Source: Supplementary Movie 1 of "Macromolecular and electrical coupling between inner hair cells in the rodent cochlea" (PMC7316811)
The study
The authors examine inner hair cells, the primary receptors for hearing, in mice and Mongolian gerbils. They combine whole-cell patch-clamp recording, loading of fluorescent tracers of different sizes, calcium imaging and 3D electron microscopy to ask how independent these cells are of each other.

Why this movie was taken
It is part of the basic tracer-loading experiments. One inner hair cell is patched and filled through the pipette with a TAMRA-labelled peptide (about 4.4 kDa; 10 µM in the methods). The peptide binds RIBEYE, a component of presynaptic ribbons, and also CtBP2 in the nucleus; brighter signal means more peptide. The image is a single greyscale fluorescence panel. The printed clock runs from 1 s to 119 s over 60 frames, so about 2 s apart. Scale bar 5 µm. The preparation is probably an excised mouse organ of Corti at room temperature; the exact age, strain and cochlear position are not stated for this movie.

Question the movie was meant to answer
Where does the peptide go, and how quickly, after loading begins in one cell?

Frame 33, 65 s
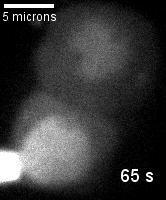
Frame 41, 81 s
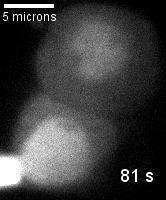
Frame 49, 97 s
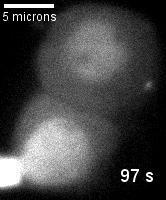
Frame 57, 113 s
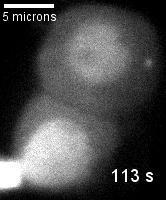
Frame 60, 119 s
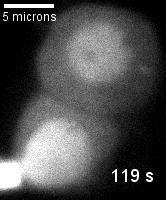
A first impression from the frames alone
A labelled spot roams one patch of cytosol and keeps returning. A small spot is first clear at 57-63 s, recurs at 67-77 s and 95-119 s, and moves by up to about 0.6 µm/s. All sightings lie within a zone of roughly 2-3 µm in the same part of the cell, and it goes inward, outward and back. Anchored ribbons should not do this, while free cytosolic diffusion should carry a small vesicle out of the zone. A confined or tethered carrier, an unanchored ribbon or RIBEYE-rich precursor moving in and out of focus, or a particle trapped above the cell could. If it carries RIBEYE, it would be unusually fast for ribbon material.

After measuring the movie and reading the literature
Glowing speck wanders randomly inside a hair cell
In one mouse inner hair cell, filled with a ribbon-binding dye through its neighbour, a bright speck wanders between nucleus and cell edge in a way that random diffusion can explain without a tether; what the speck is was not tested.

This rests on one spot in one cell of one movie, and no control for its identity was available.

The spot is real. In the unpatched neighbour, a speck of about 0.3 µm fitted sigma stands 6-17 robust standard deviations above its surroundings in 19 of 60 frames, between 57 and 115 s; no other object in either cell passes the same threshold. The detector finds every injected spot of similar brightness in the first 28 frames, where nothing was seen. The cell does not drift and no frames repeat.

Its motion is less special than first thought. The 27 fits from 57 s cover 1.7 by 2.7 µm, between nucleus and margin. The first reader reasoned that free diffusion would carry a particle out. Two-second steps average 0.61 µm, turns are random (mean cosine -0.09), and pooled squared displacement grows roughly linearly to 10-20 s. The diffusion coefficient is about 0.04-0.06 µm²/s, and the fastest step is what such a walk gives about a third of the time. Free walkers in an approximate model cell cover a patch this small in 22-33% of visible runs. So a tether is not required.

Several measurements lean the other way. Only 10-22% of those walkers stay in view as often as our spot. Squared displacement falls at 24-40 s, and in the first burst it is not monotonic. Weak confinement stays possible.

The "unusually fast" claim mixes sampling intervals. Over 40-50 s the spot's displacement is about 0.025 µm/s, below the 0.0995 µm/s reported for ribbon precursors off microtubules in young inner hair cells. Cytosolic RIBEYE bodies with Brownian-looking motion are described in developing cells, and unanchoring is suggested in hearing cochleae after noise.

Identity is untested. The peptide binds RIBEYE, and Movie 2 shows similar-sized spots mostly at cell margins, but those are brighter, and an organelle or peptide clump would look the same. An extracellular particle is unlikely, though debris outside cells occurs.

I found no mention of it in the paper. The recording appears to be Pair 1 of Supplementary Fig. 1c, P21, whose 120-s still contains the speck without comment.

Conclusion: confirmed spot, motion compatible with ordinary diffusion, unknown cargo. A scrambled peptide and fast 3D imaging in more cells would decide whether it is a free ribbon.

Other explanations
1. Tethered or locally confined carrier, about 20%. For: small patch, returns, MSD falls at 24-40 s, stays near focus longer than 78-90% of free walkers. Against: free diffusion gives the same extent in 22-33% of the visible runs, so a tether is not required.
2. Motor-driven carrier, about 5%. For: steps up to 0.68 µm/s. Against: no directional persistence (cosine -0.09) and Brownian step law. Runs shorter than 2 s cannot be excluded.
3. Particle outside or above the cell, about 8%. For: bright debris outside cells occurs in this preparation (Fig. 1g; Movie 2). Against: sharp, always within the outline, slow for a sub-micron particle in saline.
4. Noise, compression, drift or repeated frames, under 2%.
5. Several particles visiting in turn, perhaps 20%, not exclusive of the best explanation: gaps at 79-85 s and 91 s break identity; only 57-77 s and 93-119 s are continuous.
6. Organelle, lipofuscin or peptide clump rather than ribbon: undecided. Against a ribbon: Movie 2 spots have fitted amplitudes mostly 100-300 versus 47-81 at best here, though loading time and display scaling differ.

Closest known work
Nearest: PMC13585721 (opened in passages): live RIBEYE-tdTomato in developing mouse inner hair cells; about 15% of precursors are cytosolic and move fastest, with motion at first sight Brownian. Same: free RIBEYE bodies wandering in inner hair cells. Differs: immature cultures, overexpressed label, 45-80 s frames; there the RIBEYE identity is known, here it is not.
PMC11042220 (opened in passages): precursors not on microtubules 0.0995 µm/s, microtubule-bound 0.0055 µm/s. Our spot's root-mean-square displacement over 40-50 s is about 0.025 µm/s (computed), so it is not unusually fast at slow sampling; frame intervals there were not checked.
PMC10998851 (opened in passages): RIBEYE-tagRFP in hearing cochlea; noise increases ribbon movement, suggesting unanchoring; 5-min frames.
PMC12286606 (opened in passages): zebrafish precursors, 79.8% confined and 20.2% directed, reported not free-floating.
PMC5547071 (opened in passages): small, more mobile Ribeye puncta in zebrafish hair cells.
PMC5025287 (opened in passages): vesicle D 0.025 µm²/s at mossy fibres, said to be comparable to ribbon synapses.
Left as new: only a 2-s-sampled track of one unidentified spot in one apparently P21 hair cell.

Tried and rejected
Second roaming or static spot in the main movie: none above threshold, none in the time mean. Drift, duplicated frames and detector sensitivity checked. Directed motion by turn angles and step law: no support. Confinement versus simulated free diffusion: not required, not excluded. Movie 2 as stationary-spot control: imperfect, since some linked tracks jump 0.3-0.65 µm per slice and many detections at edges are not ribbons. Spot brightness against cytosol to decide labelling: confounded by focus.

